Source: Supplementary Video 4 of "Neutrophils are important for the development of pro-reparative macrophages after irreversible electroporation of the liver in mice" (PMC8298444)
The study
The authues apply short, high-field electrical pulses (IRE, a non-thermal way of ablating tissue) to the left liver lobe of mice, then use intravital imaging and flow cytometry to study cell death, neutrophils and monocytes/macrophages.

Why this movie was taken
It is one of a series filmed in living, anaesthetised LysM-eGFP mice at baseline and at several times after IRE (1500 V/cm, 8 pulses of 100 µs); this one is labelled 2 hours after IRE. Green: neutrophils (eGFP). Red: PECAM-1 antibody given intravenously, marking the endothelium of the microvasculature. Blue: SYTOX, marking nuclei of dead cells. Single panel, 25x objective, region within the injury area. Thin coloured lines appear to be computed cell tracks, coloured by time (scale at lower right, blue early to red late). The printed clock runs from 0 to about 13 min 15 s. Scale bar 50 µm.

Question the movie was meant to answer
At this time after IRE, how do neutrophils move in the treated liver, and what is the state of the microvessels and of cell death there?

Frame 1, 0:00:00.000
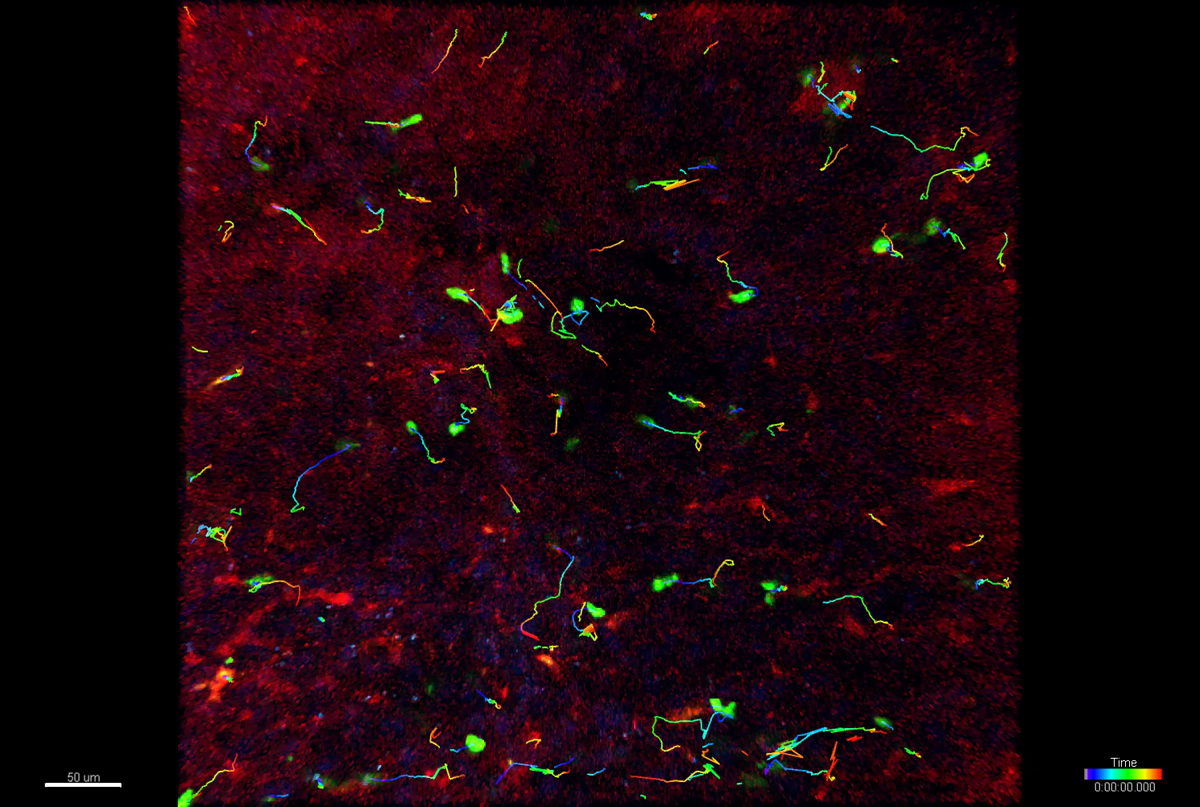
In a healthy liver, blood percolates between plates of hepatocytes through sinusoids, narrow channels lined by thin, fenestrated endothelium. Neutrophils pass through or briefly patrol this network, and in other sterile liver injuries they adhere and crawl toward signals from dying cells. IRE permeabilises cell membranes with electrical pulses, so this movie asks what neutrophils, microvessels and dying cells are doing two hours later.

PECAM-1 does not outline a continuous sinusoidal mesh: it appears as a weak haze with bright patches and short segments, and is nearly absent from the central tissue. That alone does not show vessel damage. The same study's untreated baseline movie is also patchy, though brighter, and sinusoidal endothelium is reported to carry less PECAM-1 than other endothelium [PMC8564042]. Because the antibody arrives by blood, weak label could mean lost endothelium, poor delivery, low expression or an unfavourable depth.

Neutrophils are present within the injury, scattered singly or in small groups, some rounded and others elongated or lobed as crawling cells are. The tracks, drawn in advance for the whole recording, predict mixed behaviour: some cells will travel tens of micrometres along bending paths, others will stay nearly in place, with no obvious shared direction. Dim cells may be deeper neutrophils or LysM-expressing monocytes.

SYTOX already marks many blurred, nucleus-sized spots, densest in the lower tissue, among smaller bright specks. Dead cells, probably mostly hepatocytes, are therefore widespread there; fewer marked nuclei elsewhere need not mean survival, since dye delivery and depth also vary.

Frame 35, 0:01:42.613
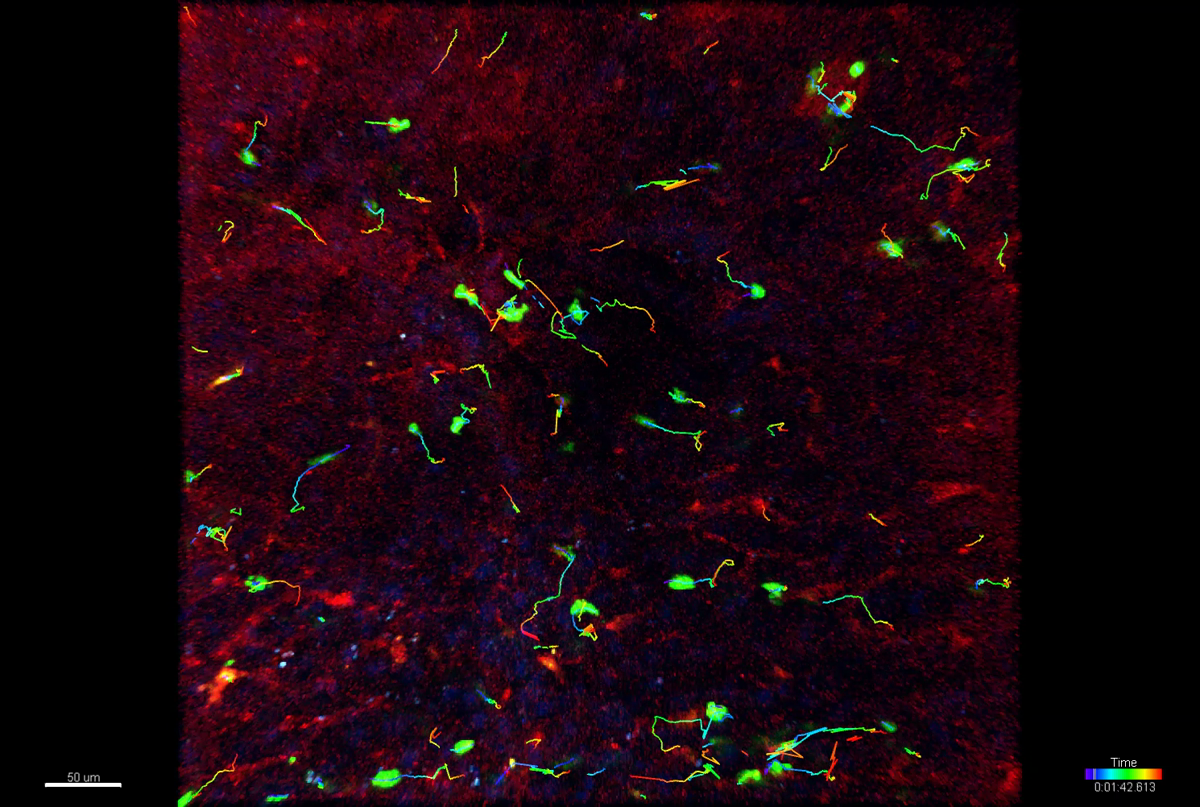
Neutrophils are actively crawling through the damaged tissue, each on its own course. One elongated cell left of centre slides about 15-20 µm along its path, roughly 10 µm/min, while others advance about 10 µm and several barely move. A two-lobed cell in the lower tissue draws into a compact body as it advances, and its neighbour bends into a hook, as expected when actin-driven protrusion at the front alternates with contraction at the rear. Neighbours head in different directions, so there is still no sign of collective migration to one focus; local cues or the available passages probably steer each cell.

Some neutrophils brighten near the lower edge and upper right, which may be arrival or movement into the imaged depth.

PECAM-1 remains fragmented, with no continuous sinusoids emerging. SYTOX-marked nuclei become clearer, and about a fifth more can be counted, most of the gain coming early. PECAM-1 fragments sharpen with them, so a slight focus shift could explain this rather than new deaths.

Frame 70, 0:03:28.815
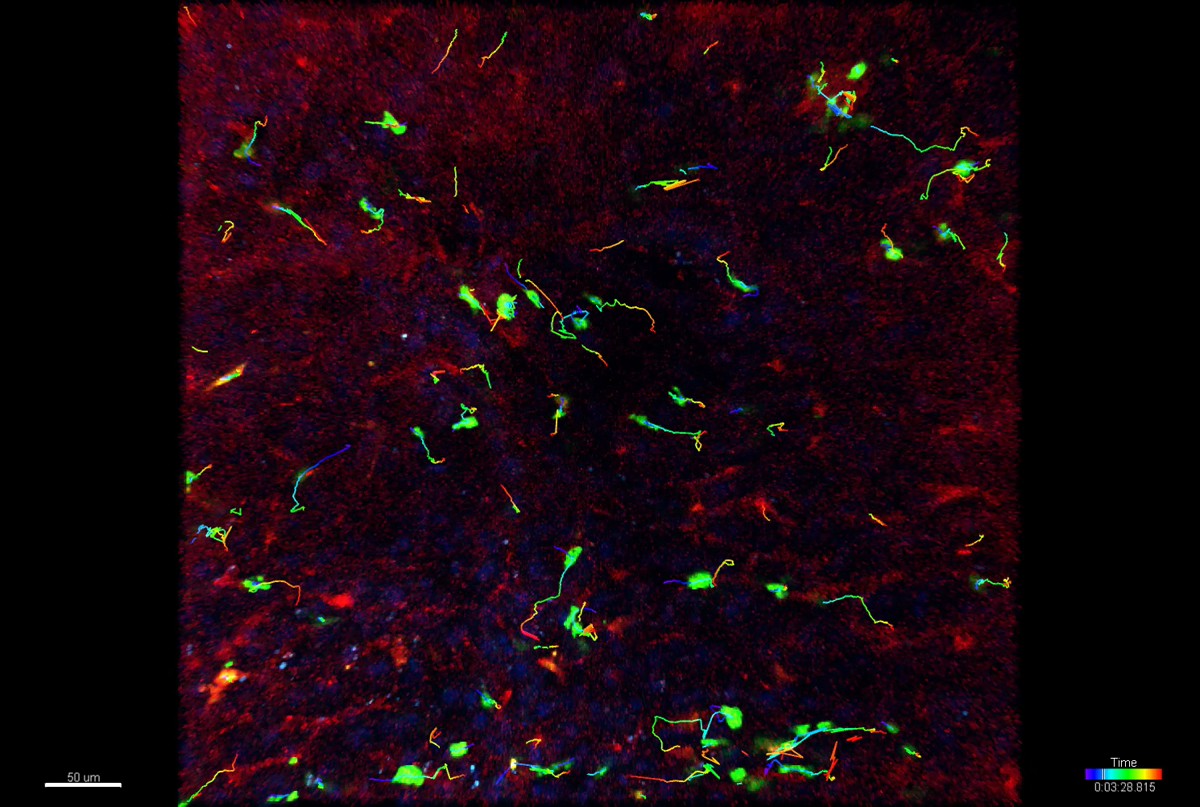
The neutrophils keep crawling independently, and their speeds differ widely within the same damaged area. A slender cell near the centre travels nearly 20 µm, about 10 µm/min, past rounder neighbours that barely shift. The compact cell in the lower tissue advances about 12 µm, and the hooked one covers about as much while straightening into a long, lobed body, so its change of shape accompanies real displacement. PECAM-1 fragments stay in place to within a micrometre or so, so these are active cell movements rather than tissue drift. Slower neutrophils may be held by adhesion, confinement or a strong local cue.

The fast cell left of centre fades as it moves on, whereas others brighten, probably because cells are changing depth within the tissue.

No sinusoid shows a continuous PECAM-1 outline, so it remains unclear whether neutrophils follow vessels or have entered the parenchyma. The number of SYTOX-marked nuclei holds nearly steady, so this interval shows no wave of new death.

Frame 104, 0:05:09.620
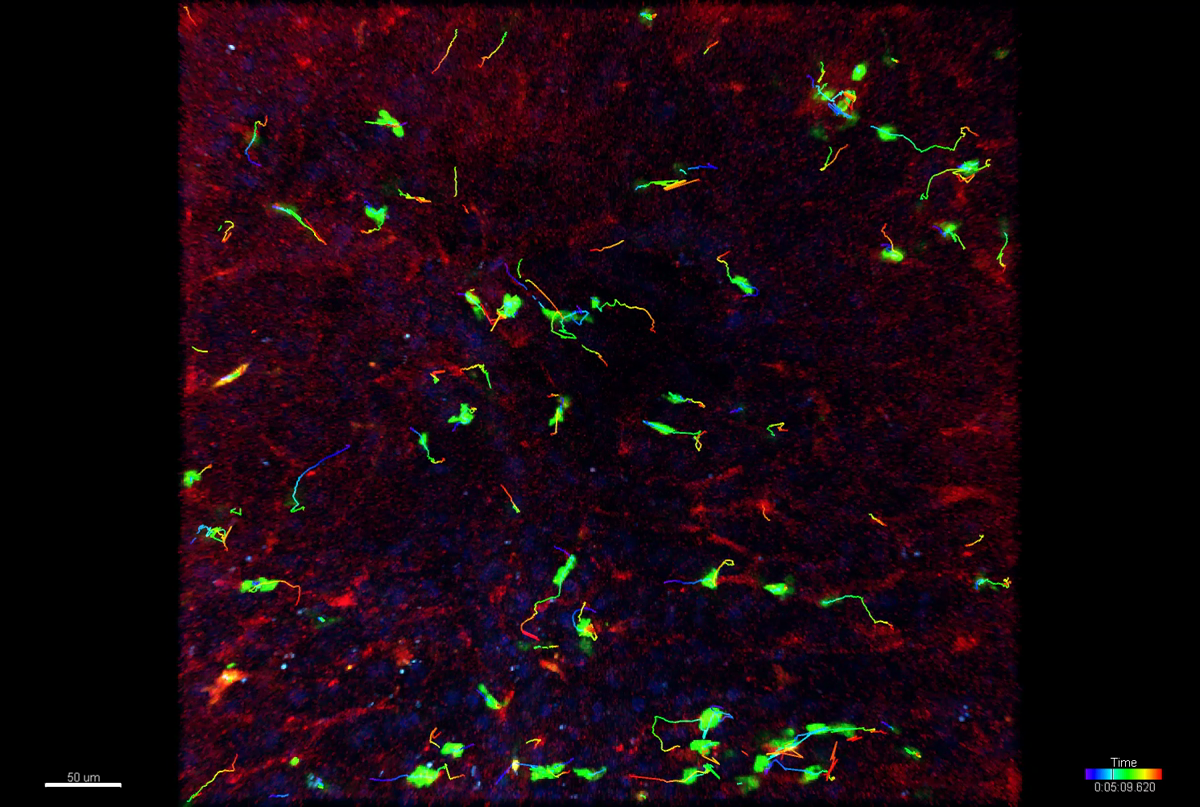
Neutrophil crowding is changing locally, yet nothing here amounts to a swarm converging on one focus. Near the lower edge, a rounded cell crawls about 15 µm to lie against its neighbours as several nearby cells brighten and lengthen. In the upper right, by contrast, one neutrophil leaves a small cluster, moving about 20 µm away. Contact with neighbours therefore does not reliably hold these cells; the lower-edge grouping could reflect a shared local cue, a common passage or cells rising into focus.

Individual neutrophils also change pace and shape. The slender central cell travels roughly 16-18 µm and meets a neighbour. In the lower tissue, an already elongated neutrophil above the formerly hooked one becomes a rod and advances about 10 µm, while the hooked one, lately long and lobed, gathers into a compact body, suggesting its rear has retracted. The fast cell left of centre has now faded almost from view, probably by leaving the imaged depth.

SYTOX-marked nuclei grow slightly more numerous as PECAM-1 segments sharpen, but some nuclei seen earlier are fading. Gain in some places with loss in others suggests that the imaged layer is slowly moving through the tissue, so neither fresh death nor vessel recovery can be read from it.

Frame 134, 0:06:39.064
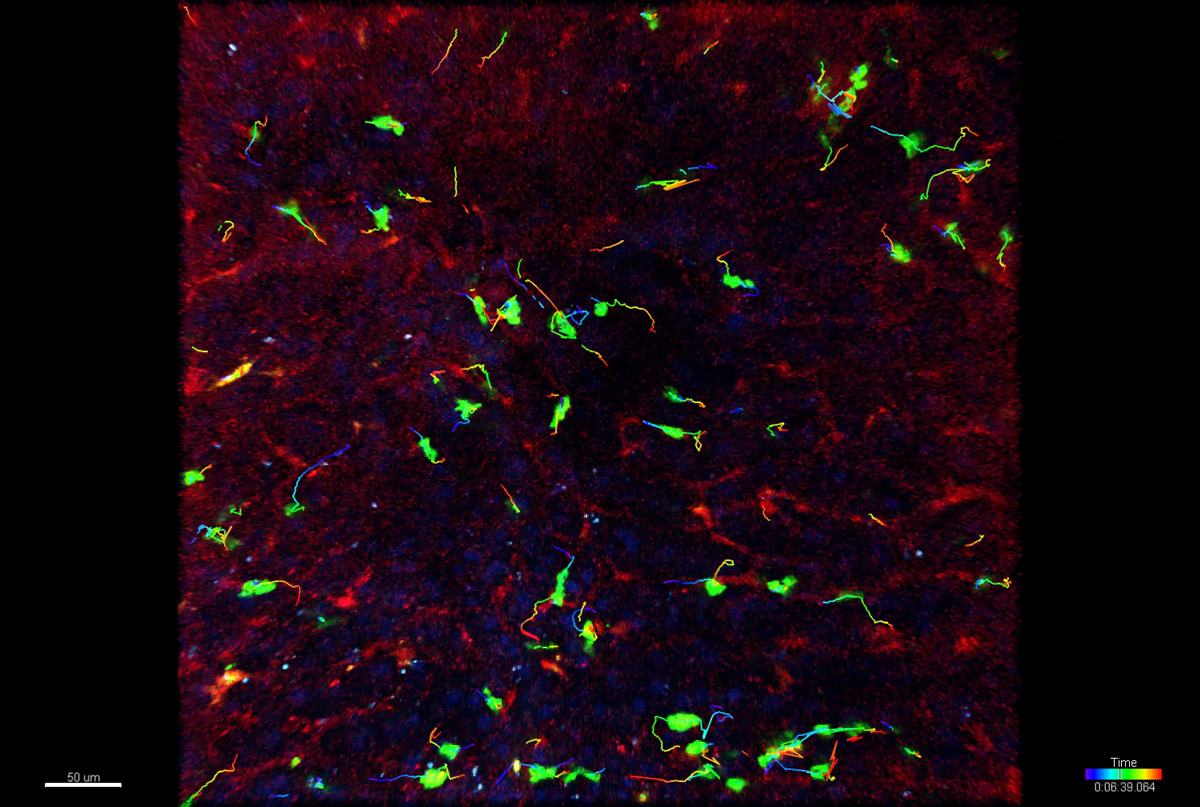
The neutrophils continue to form only temporary contacts. A large cell in the lower-edge group crawls about 18 µm away from the neighbour it was touching, mostly in the second half of the interval, turning its long axis to the new heading. This loosening weakens the idea of one strong cue holding the group. In the upper right, a neutrophil travels about 17 µm along a bending path, probably the one that left the cluster.

Others slow or reshape. The slender central cell gathers into a compact body beside its neighbour, while the rod-like cell in the lower tissue narrows and gains only about 10 µm. Contact, confinement or a turn could each explain such pauses.

Right of centre, PECAM-1 now resolves short, branching vessel segments, so some endothelium persists in the injury. More SYTOX-marked nuclei and several dim neutrophils come into view at the same time, while nuclei seen at the outset keep fading. A continuing depth shift explains all of these better than reperfusion, new death and recruitment occurring in step.

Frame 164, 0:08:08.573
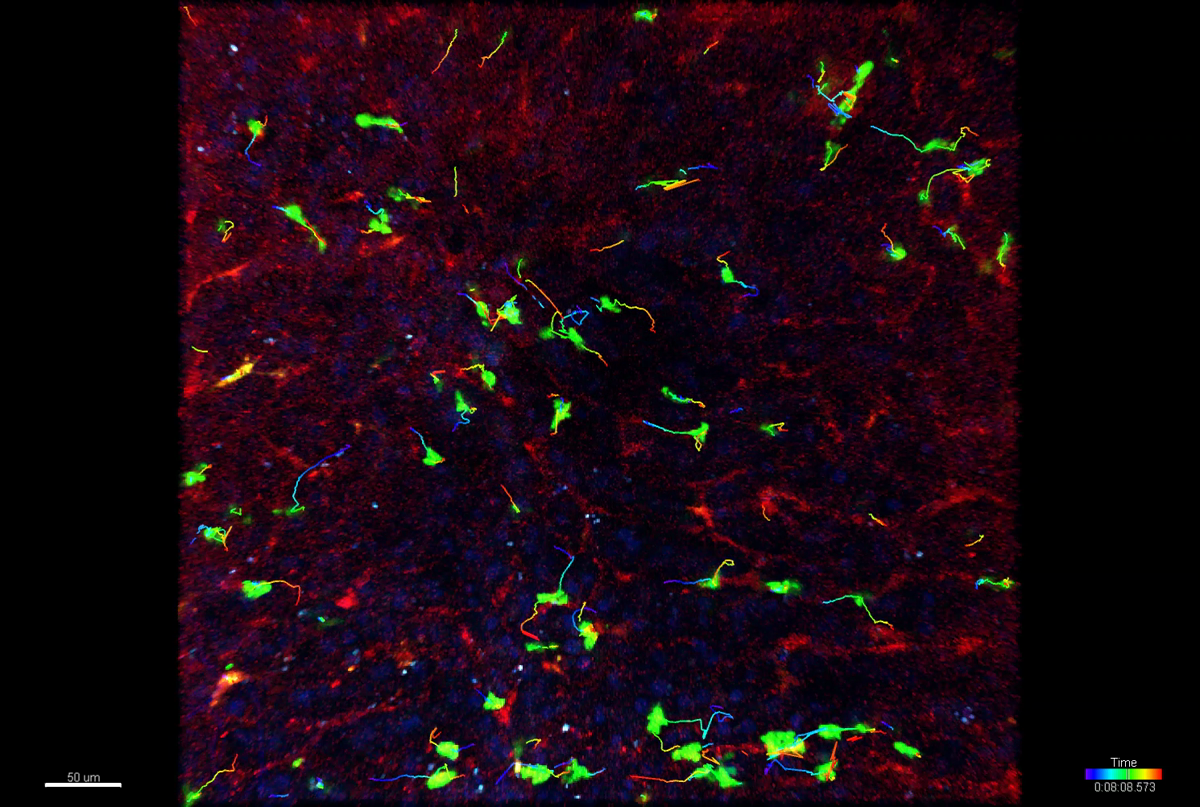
Several neutrophils are now changing direction, and their shapes suggest how. The rod-like cell in the lower tissue first widens at its leading end into a T, then draws in its trailing stalk and lies across its former axis, having gained only about 10 µm. The elongated cell right of centre advances roughly 18 µm and ends with a broad, triangular front. In other confined settings, neutrophils spread or fork at the front while competing protrusions test alternative passages; obstacles or shifting cues could explain these turns.

Other cells keep travelling: the large lower-edge neutrophil moves another 18 µm or so from its group, and one in the upper right covers a similar distance. The slender central cell stretches out again, so its compact pause was temporary.

Two neutrophils beside the branched PECAM-1 segment scarcely move, perhaps adhering there, though contact in depth is unproven. That segment persists without becoming a continuous network. SYTOX-marked nuclei again become somewhat more numerous and brighter as vessel segments sharpen, which fits the same slow change of depth.

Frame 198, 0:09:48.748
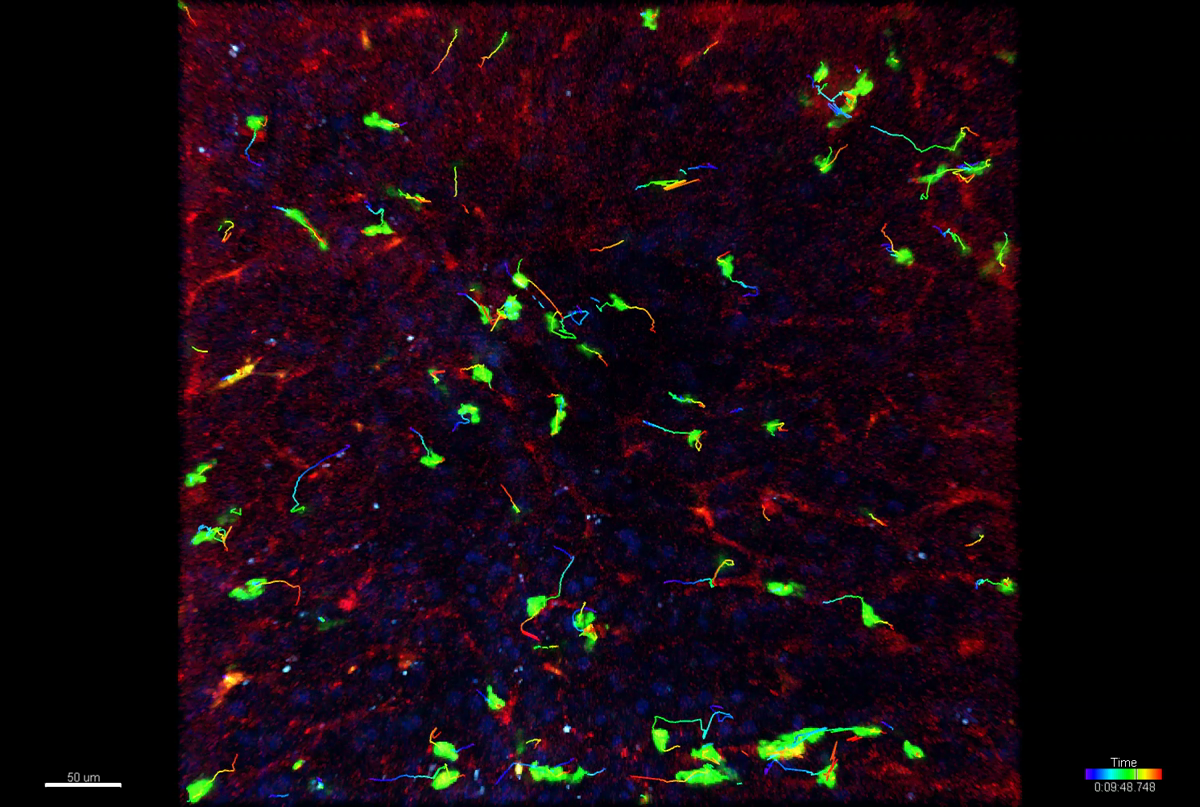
Neutrophils near the lower edge are joining and lining up, which suggests that a shared passage or surface is guiding them. One body crawls about 10 µm to meet a larger one, and late in the interval the two form a band about 45 µm long, with a smaller neutrophil beyond a gap in the same line. The drawn track bridges that gap, so this is a row of several cells rather than one stretched cell. PECAM-1 signal runs beneath part of the row, consistent with a vessel there, although overlap in depth is possible.

Elsewhere some contacts break. The slender central cell pulls away from its neighbour. In the upper right, the cluster resolves into distinct bodies around a PECAM-1-rich patch. The large cell that left the lower-edge group turns and advances about 12 µm toward the edge. The T-shaped cell in the lower tissue gathers into a compact body and moves about as far, resolving its turn.

Beside the branched PECAM-1 segment, one of the two slow neutrophils creeps away and dims while the other stays, so any adhesion there was not uniformly lasting. The number of SYTOX-marked nuclei holds roughly steady in this interval.

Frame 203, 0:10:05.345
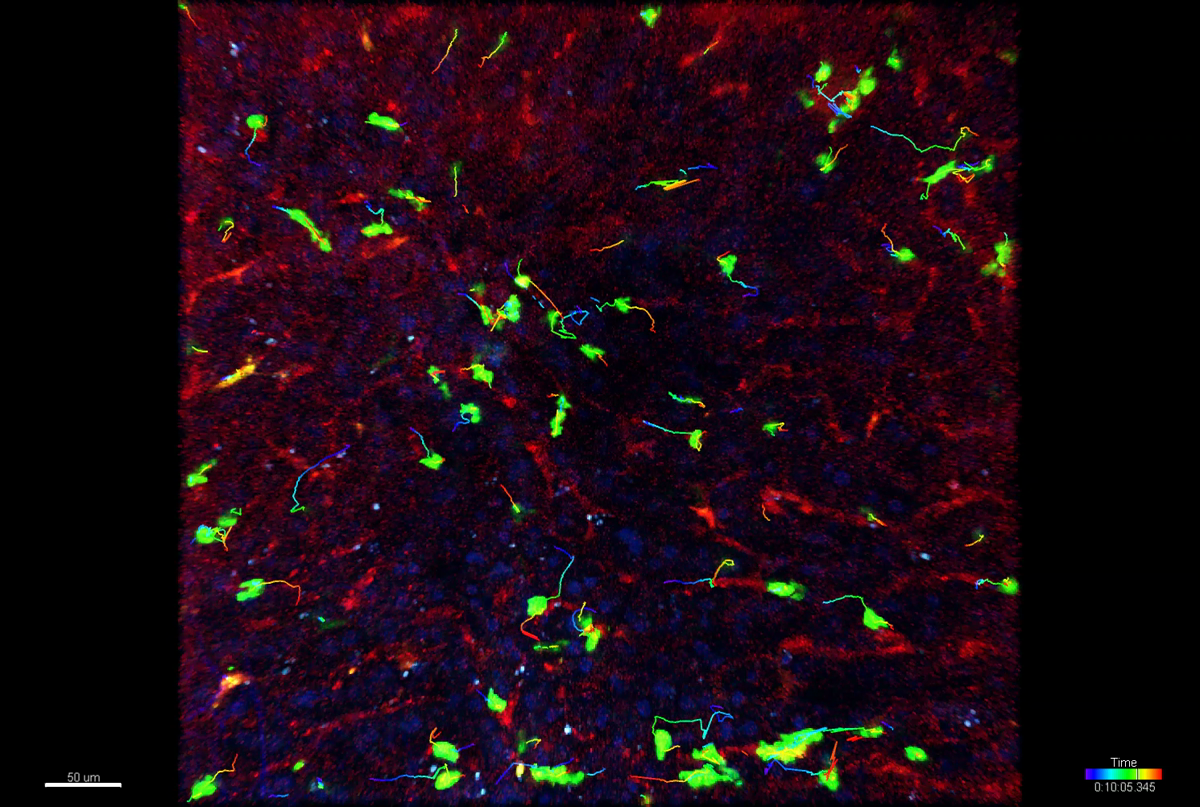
Only about 17 seconds pass, so even the fastest neutrophils seen so far, at roughly 10 µm/min, would cover about 3 µm. Most cells indeed hold their position; the elongated one right of centre edges a few micrometres along its course. Near the lower edge, the row keeps its bulky multicellular body and a smaller neutrophil beyond it.

More endothelium is visible: short PECAM-1 segments sharpen in the upper left, below the centre and in the lower right, where some run roughly parallel, as sinusoids between hepatocyte plates might. Neutrophils, including those around the upper-right PECAM-1 patch, brighten and widen in the same seconds, and more SYTOX-marked nuclei can be counted. Endothelium, leukocytes and dead nuclei could hardly all change so fast, so the tissue has probably moved in depth by a small step. This is neither reperfusion nor a burst of death, and no continuous network appears.

